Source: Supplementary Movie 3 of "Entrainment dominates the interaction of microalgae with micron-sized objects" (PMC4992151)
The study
The authors mix the swimming green alga Chlamydomonas reinhardtii (wild-type strain CC125, cell body about 10 µm, front-mounted flagella) with passive polystyrene beads 1 µm in diameter, and ask how the swimmers affect bead motion. They use bulk measurements, tracking of single beads, simulations and theory.

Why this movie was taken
It is a close, high-speed view of a cell and a bead in the thin-chamber (Hele-Shaw) experiment, where the suspension is confined in a channel 26 µm thick. In these experiments the medium contains Percoll, to match the density of the beads, which also makes it more viscous than water; average swimming speed is about 49 µm/s. Single-panel bright field, 100x magnification, no fluorescent marker. Recorded at 500 frames per second and played 17 times slower; about half of the frames in the file are repeats. No clock or scale bar is visible in the frames checked. Objects out of focus lie at other depths.

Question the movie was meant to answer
What happens to a bead, and to the cell, when a swimming alga comes near it?

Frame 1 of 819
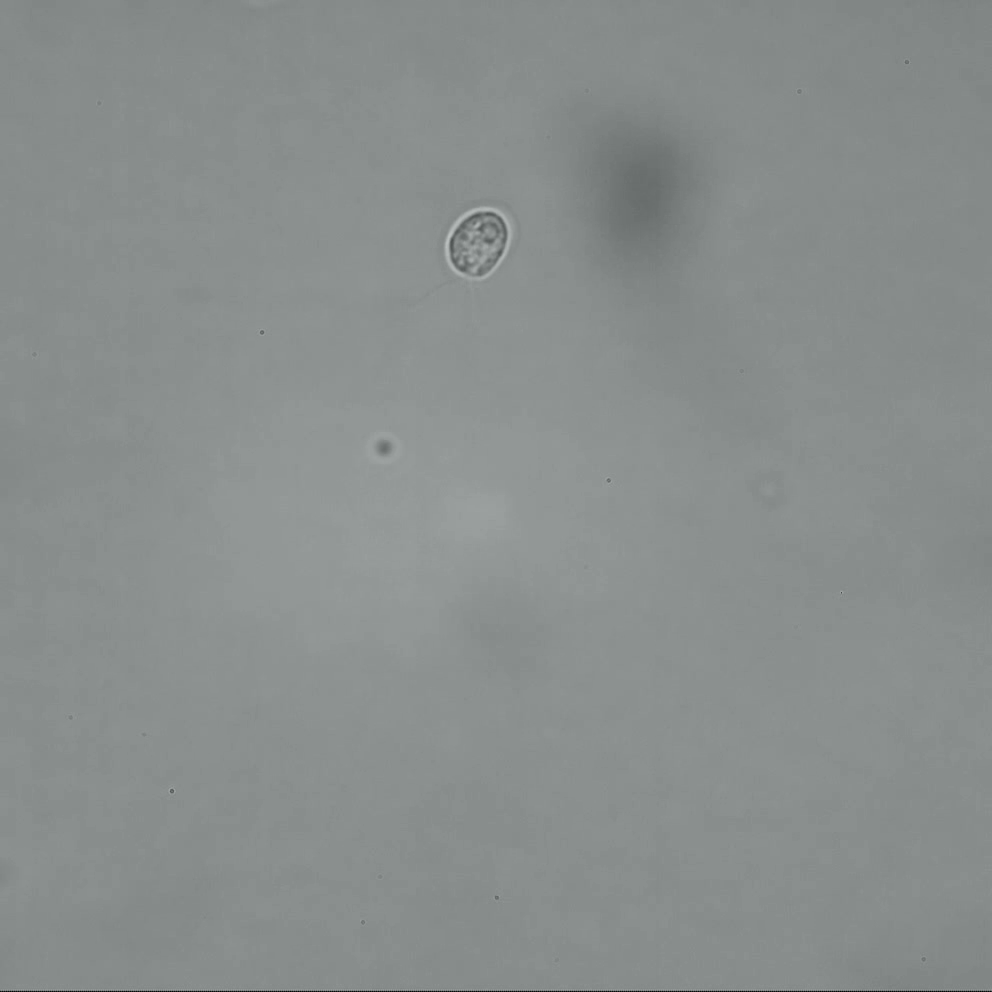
Chlamydomonas swims by pulling: two flagella at the anterior pole sweep back in a breaststroke and recover forward, driven by dynein motors that slide and bend the microtubule axoneme. In other work the beat runs at roughly 50 Hz in water, and the more viscous Percoll medium probably slows it, so 500 frames per second should resolve single strokes. At this scale viscosity overwhelms inertia. The cell advances only while its flagella work, and a passive bead moves only by thermal agitation, by the flow around the swimmer or by contact. The experiment asks which of these dominates at close range: whether the bead is merely jostled, swept aside, struck by a flagellum or carried along with the body, and whether the cell's own course changes.

Here the cell is intact and ovoid, its cytoplasm granular with organelles. Two faint flagella project from the pole nearer a small, slightly defocused sphere, the likely bead, which lies two to three body lengths away. The anterior end therefore points broadly toward the bead, so an encounter is possible, but one frame cannot show whether the cell is swimming. The large blurred body beside it is probably another alga at a different depth.

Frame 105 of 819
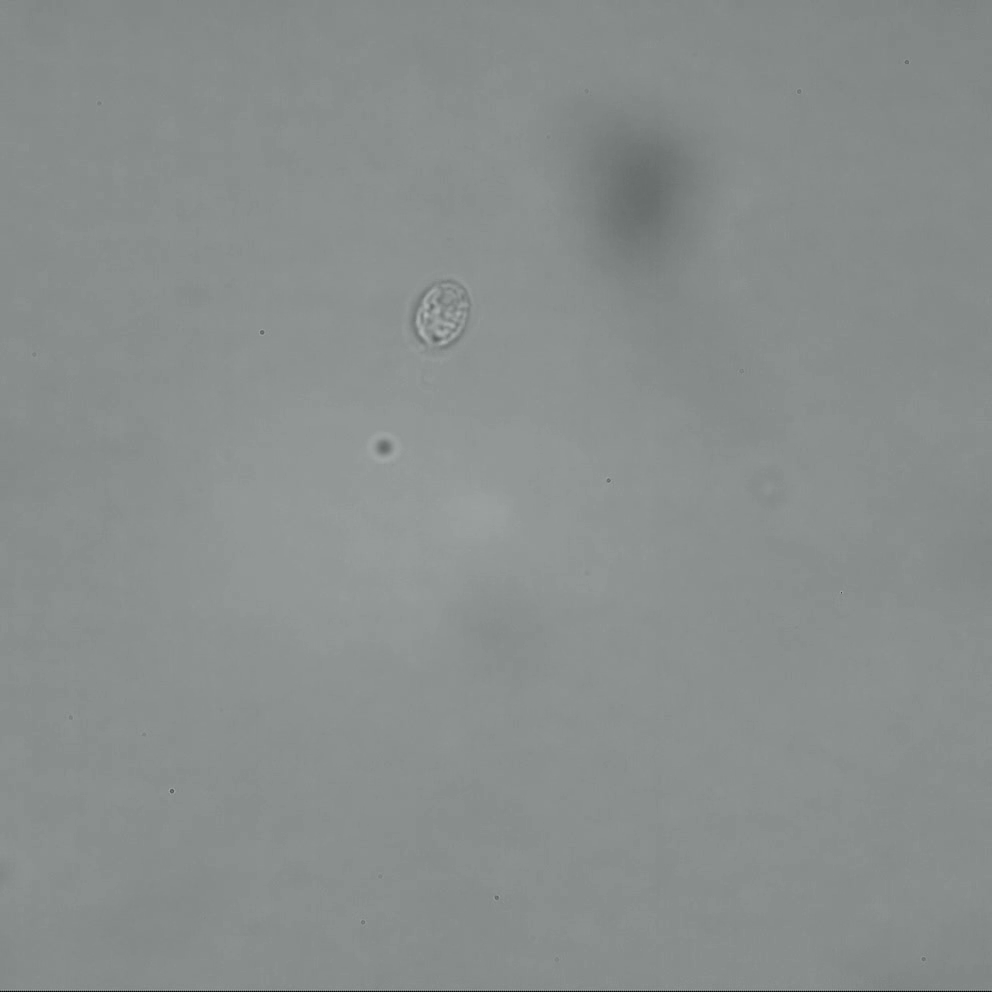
The alga is swimming, flagella first, toward the bead. Its body gains a little over one body length in roughly a tenth of a second (allowing for the repeated frames), at or above the average speed for these cells. It gets there stroke by stroke: each surge is followed by a backslip of about 3 to 6% of its length, as expected of breaststrokes whose backward pull outweighs the forward recovery.

Near the end the strokes lose their strength for several cycles. The surges shrink to less than half, and the body rocks from side to side by several degrees without changing course. This is probably a slip in the synchrony of the two flagella; in other work such slips arise without a stimulus and rock the cell in the same way (PMC3973360).

The cell also rolls or changes its focal level: its edge halo weakens and a round internal body near the rear, probably the pyrenoid, fades from view.

The bead has made no net move, although the anterior pole is now only about one and a half body lengths away. At this range the swimmer's flow is too weak or too brief to shift it noticeably. The large blurred body has also stayed fixed, so if it is an alga, it is not swimming.

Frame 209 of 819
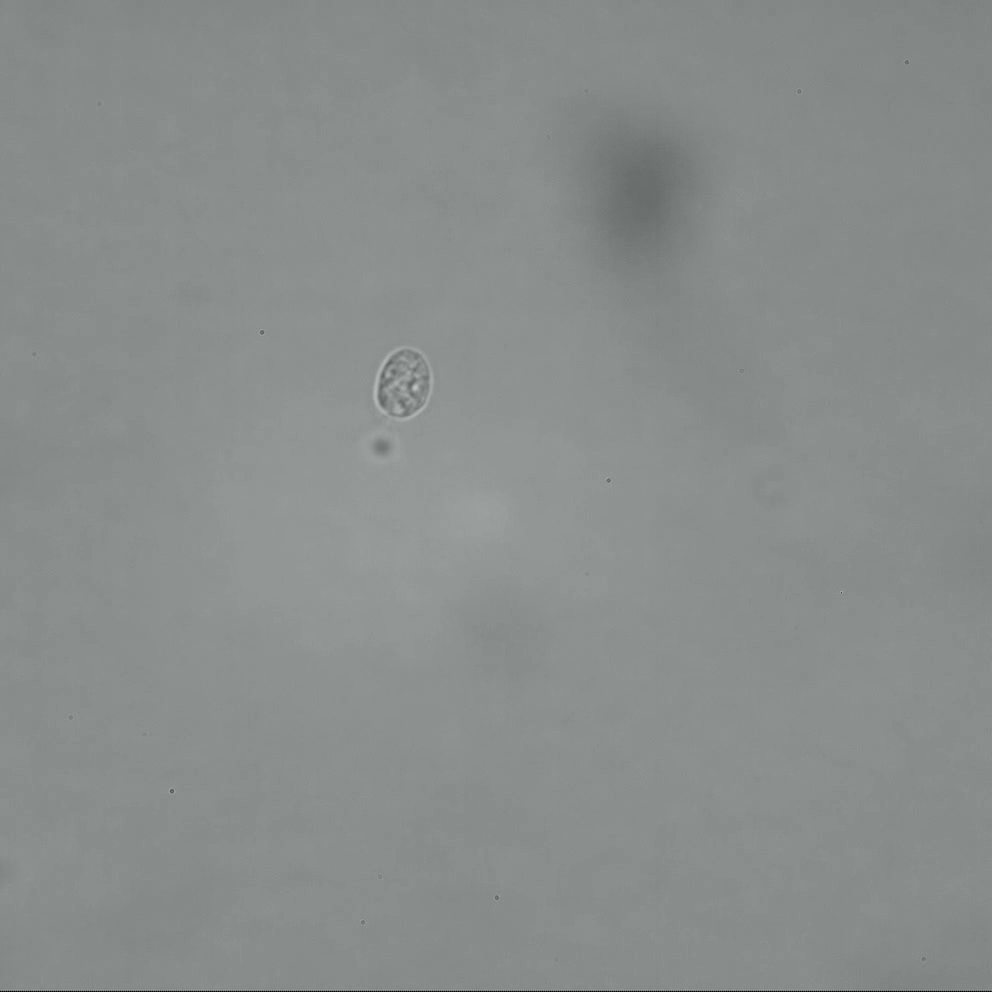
The swimmer has brought the bead within reach of its flagella, about half a body length or less ahead of its anterior pole, and has not yet clearly turned away or slowed. Its body advances about one more body length, by uneven steps that fit alternating power and recovery strokes. Late in the interval a flagellum extends forward beside the bead, but contact cannot be resolved.

The bead now responds, before any visible touch by the body: it drifts about one bead diameter toward the cell's path, then reverses as the anterior pole closes in. This is probably more than thermal jostling over such a short time. Flow is the likely driver, since other work shows that a puller draws in fluid from ahead but, close to its front, pushes fluid forward with it. Flagellar strokes could contribute to the reversal.

The bead also blurs while the distant body does not, suggesting displacement in depth. The cell's edge halo returns, again consistent with rolling or a depth change.

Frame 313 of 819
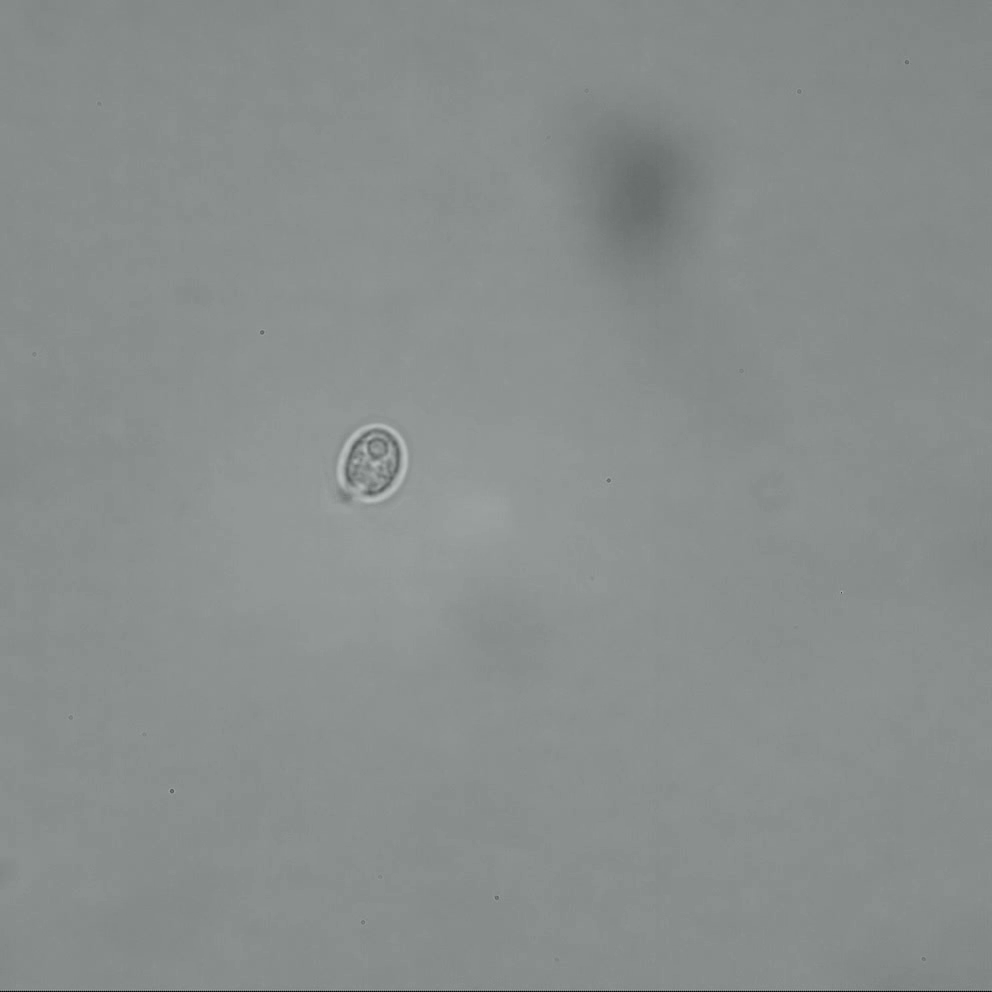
The swimmer is now carrying the bead along. The alga advances a little over one body length, and once its anterior pole closes in, the bead travels the same way, covering about 0.9 of a body length, far more than diffusion could move it in about a tenth of a second. The gap shrinks first. From about the middle of the interval the bead keeps nearly the cell's pace beside the anterior pole, sharing both the surges and the small backslips between them, and it ends at the cell's edge near the flagellar bases.

Because fluid sticks to a moving cell surface, a bead this close is probably dragged with the body. Direct contact, adhesion or flagellar pushing could also contribute, since the edge halo hides any remaining gap.

The alga keeps swimming, with no sustained, shock-like reversal; it slips back only briefly, by about 5% of its length, after each stroke. It advances somewhat more slowly mid-interval, then speeds up as its anterior tilts toward the bead's side; normal wobble could explain both. The presumed pyrenoid reappears at the rear, fitting rolling or a depth change.

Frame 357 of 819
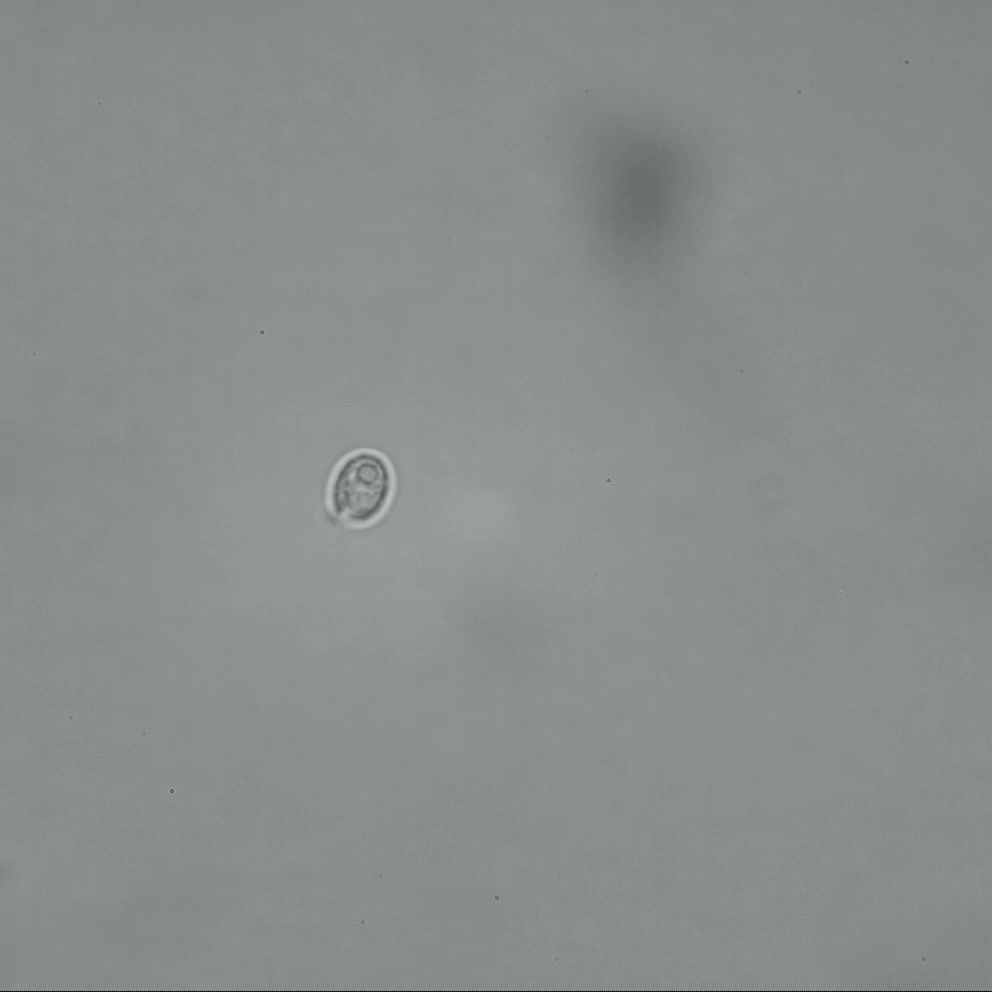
The alga goes on carrying the bead without visible cost to its own swimming. The body advances about 0.4 of its length in roughly 45 ms, slightly slower than its average before contact, and the bead covers nearly the same distance beside the anterior pole, so the pair now moves almost as one unit. A bead one tenth of the cell's width adds little viscous drag, which probably explains the unchanged course.

The advance is made of about three strokes. After each of the first two the body slips back by about 5% of its length, as expected when the flagella recover forward; then the surges weaken and the body rocks, probably because the flagella briefly fall out of step. The bead follows forward, backward and weak phases alike without visibly lagging, which favours near-contact drag or contact over isolated flagellar kicks. It probably sits near the front stagnation region, where fluid slips backward past the body only slowly. Temporary adhesion would look similar.

The bead's image becomes fainter, perhaps through a small change in depth. The presumed pyrenoid stays visible at the rear, so little rolling is evident.

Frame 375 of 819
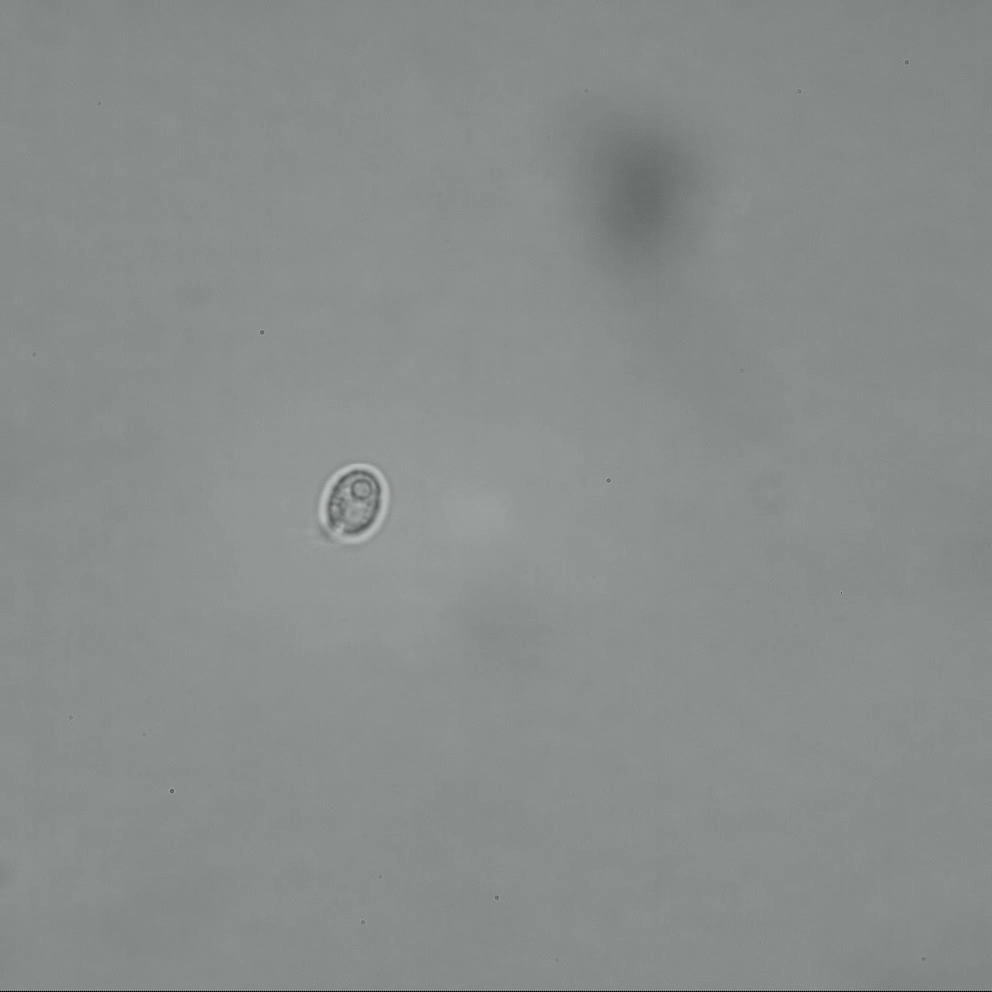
The alga carries the bead through a little more than one stroke cycle. In about 18 ms the body moves forward by a little under a quarter of its length: it ends one recovery with a slight backslip, surges, slips back again by about 5% of its length, and starts a second surge. This rhythm fits power strokes alternating with recovery strokes. With inertia negligible, the cell reverses as soon as the flagella push the other way.

The bead stays at the edge of the anterior pole, near the flagellar bases, and slips back with the body as well as surging with it. That strengthens the case for near-contact drag, or brief attachment, over separate kicks from the flagella. Faint traces beside the bead are probably parts of a flagellum, so its beat passes close by without dislodging the cargo.

The pyrenoid keeps its position within the body, so the cell has scarcely rolled and its heading is nearly unchanged. Stable orientation may help keep the bead at the front, but adhesion still cannot be excluded.

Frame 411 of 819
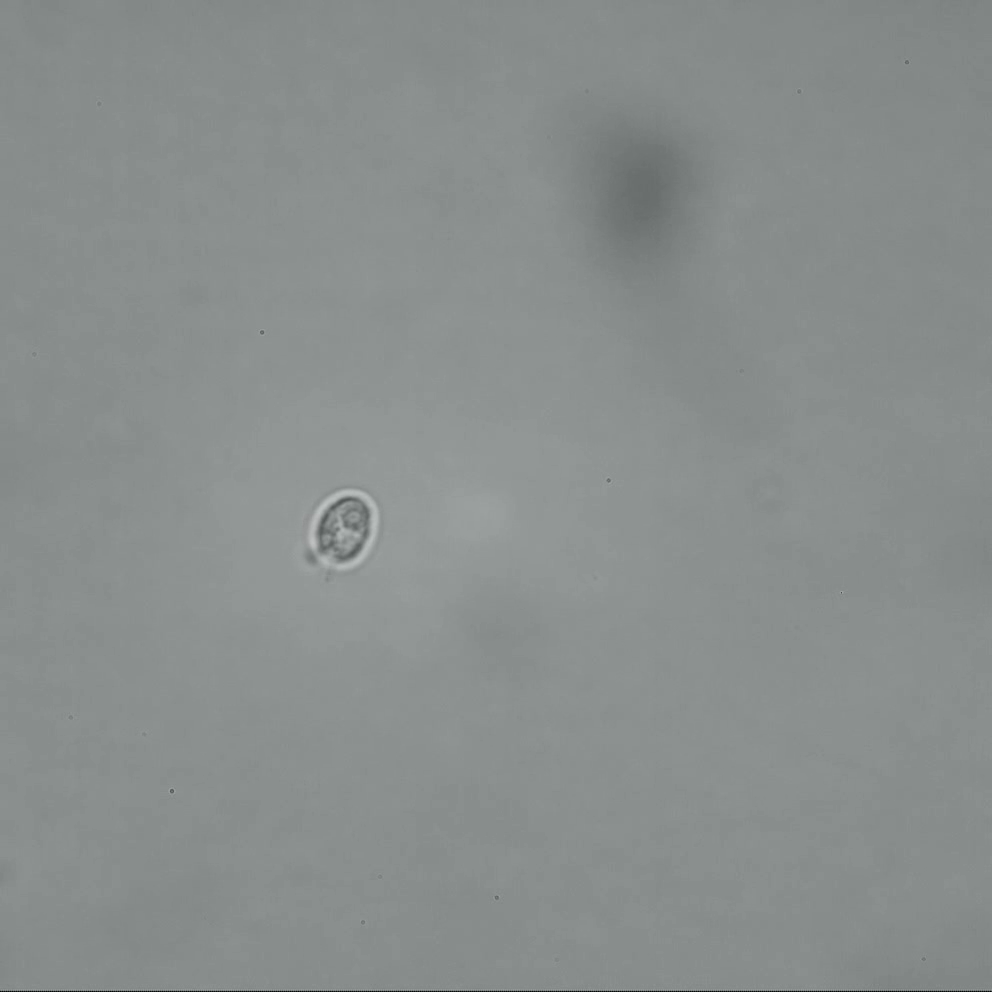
The alga keeps carrying the bead just ahead of its anterior flank, with no sign of release. Over about 36 ms both advance by roughly 0.4 of a body length, the cell gaining most on the last step, as expected of a power stroke. The body also rocks slightly as it swims, probably because flagellar forces are not perfectly balanced through each stroke, and the bead stays at the anterior edge through this rocking.

By the end the bead stands out more clearly and lies slightly farther to the side, by less than its own diameter. It may be starting to slip around the front with the near-surface flow, but a slight roll of the cell would shift it similarly. The presumed pyrenoid is fading again, which fits such a roll or a depth change. A faint trace ahead of the anterior pole is probably part of a flagellum, so the beat continues close by. Near-contact drag and temporary adhesion both remain possible.

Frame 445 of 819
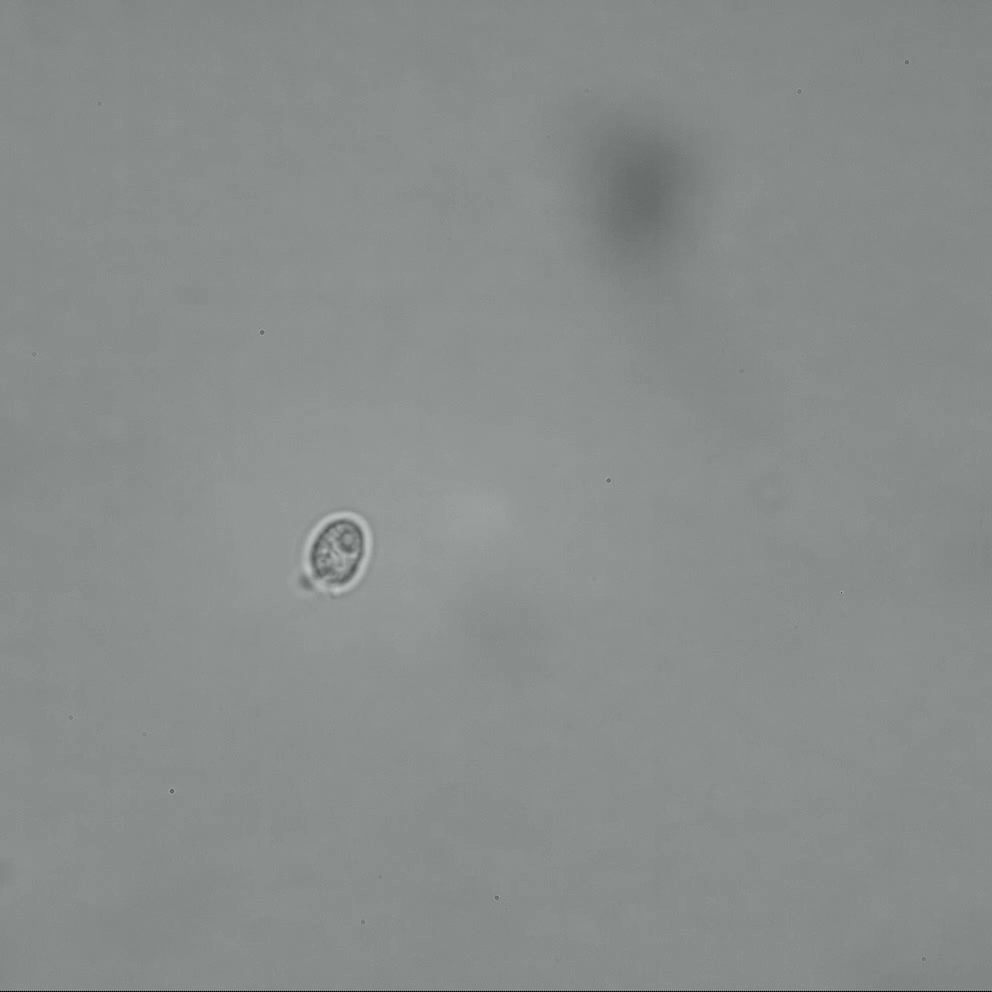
The alga keeps carrying the bead in an almost fixed place beside its anterior pole, which weakens the earlier suggestion that the bead was starting to slip around the front. Over about 34 ms both advance by roughly a third of a body length, and the bead's offset from the cell body changes by less than its own diameter.

The cell makes two strokes. Each surge is preceded by a backslip of about 3 to 4% of its length, as expected of power strokes alternating with recovery strokes, and after the second the body only creeps forward. The bead goes backward and forward with it throughout. Near-surface fluid could hold it there for a while, because fluid close to the front slides backward past the cell only slowly. Such steady tracking also suits temporary adhesion, so neither is excluded.

The bead's contrast rises and falls, perhaps from slight rocking or depth changes with the strokes. The presumed pyrenoid stands out clearly again at the rear, so its earlier fading did not mark a lasting roll. The cell's heading is nearly unchanged, with no sign of avoidance.

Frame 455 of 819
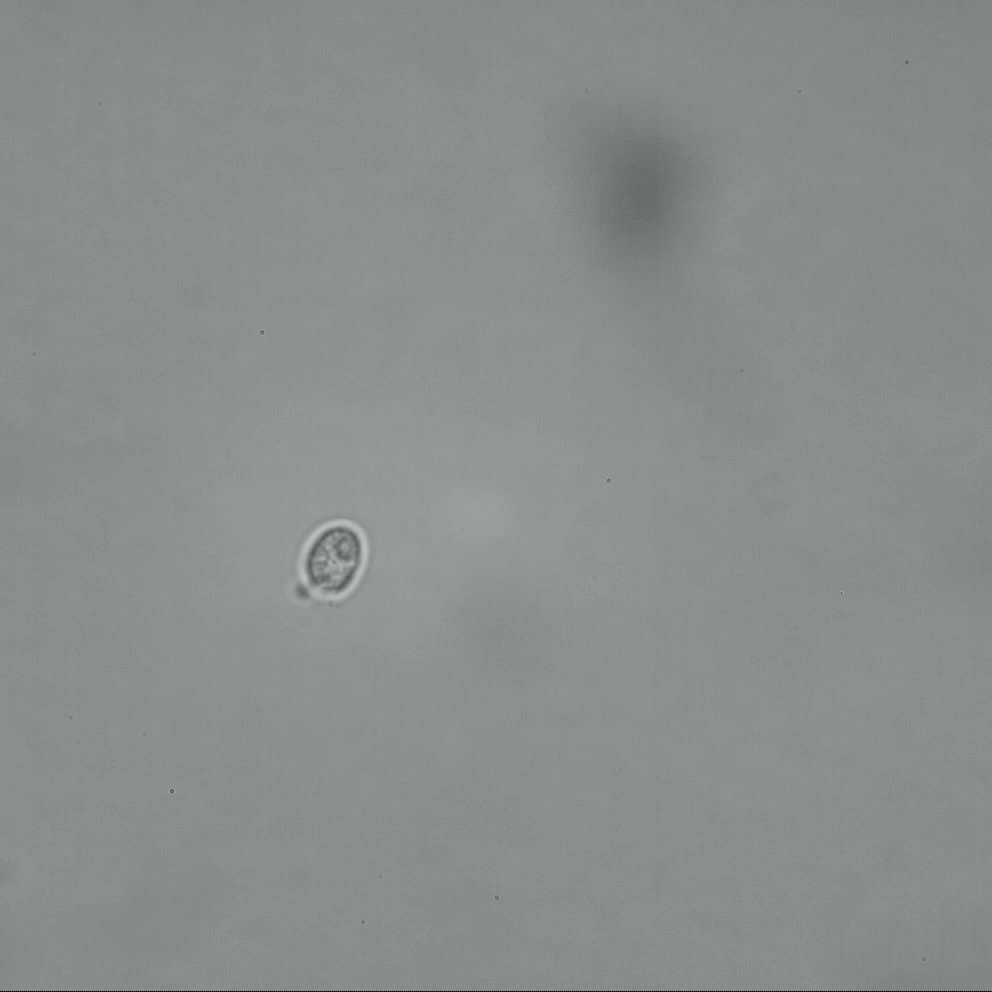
The alga still carries the bead, over an interval that probably covers only part of a stroke cycle. In about 10 ms the cell advances by a little over a tenth of its length, most of it early, then creeps forward. A faint trace just ahead of the anterior pole during the slow phase is probably part of a flagellum. If it is reaching forward in recovery, when thrust is low, that would explain the slowdown, although the full waveform cannot be seen.

The bead moves by about the same distance and slows when the body slows, keeping its place at the anterior edge to well within its own diameter. That argues against separate flagellar kicks as the main driver, but near-surface drag and temporary adhesion would look alike here.

The bead darkens and the presumed pyrenoid becomes less distinct, which fits a small roll or depth change. The cell's heading is nearly unchanged, with no avoidance and no release.

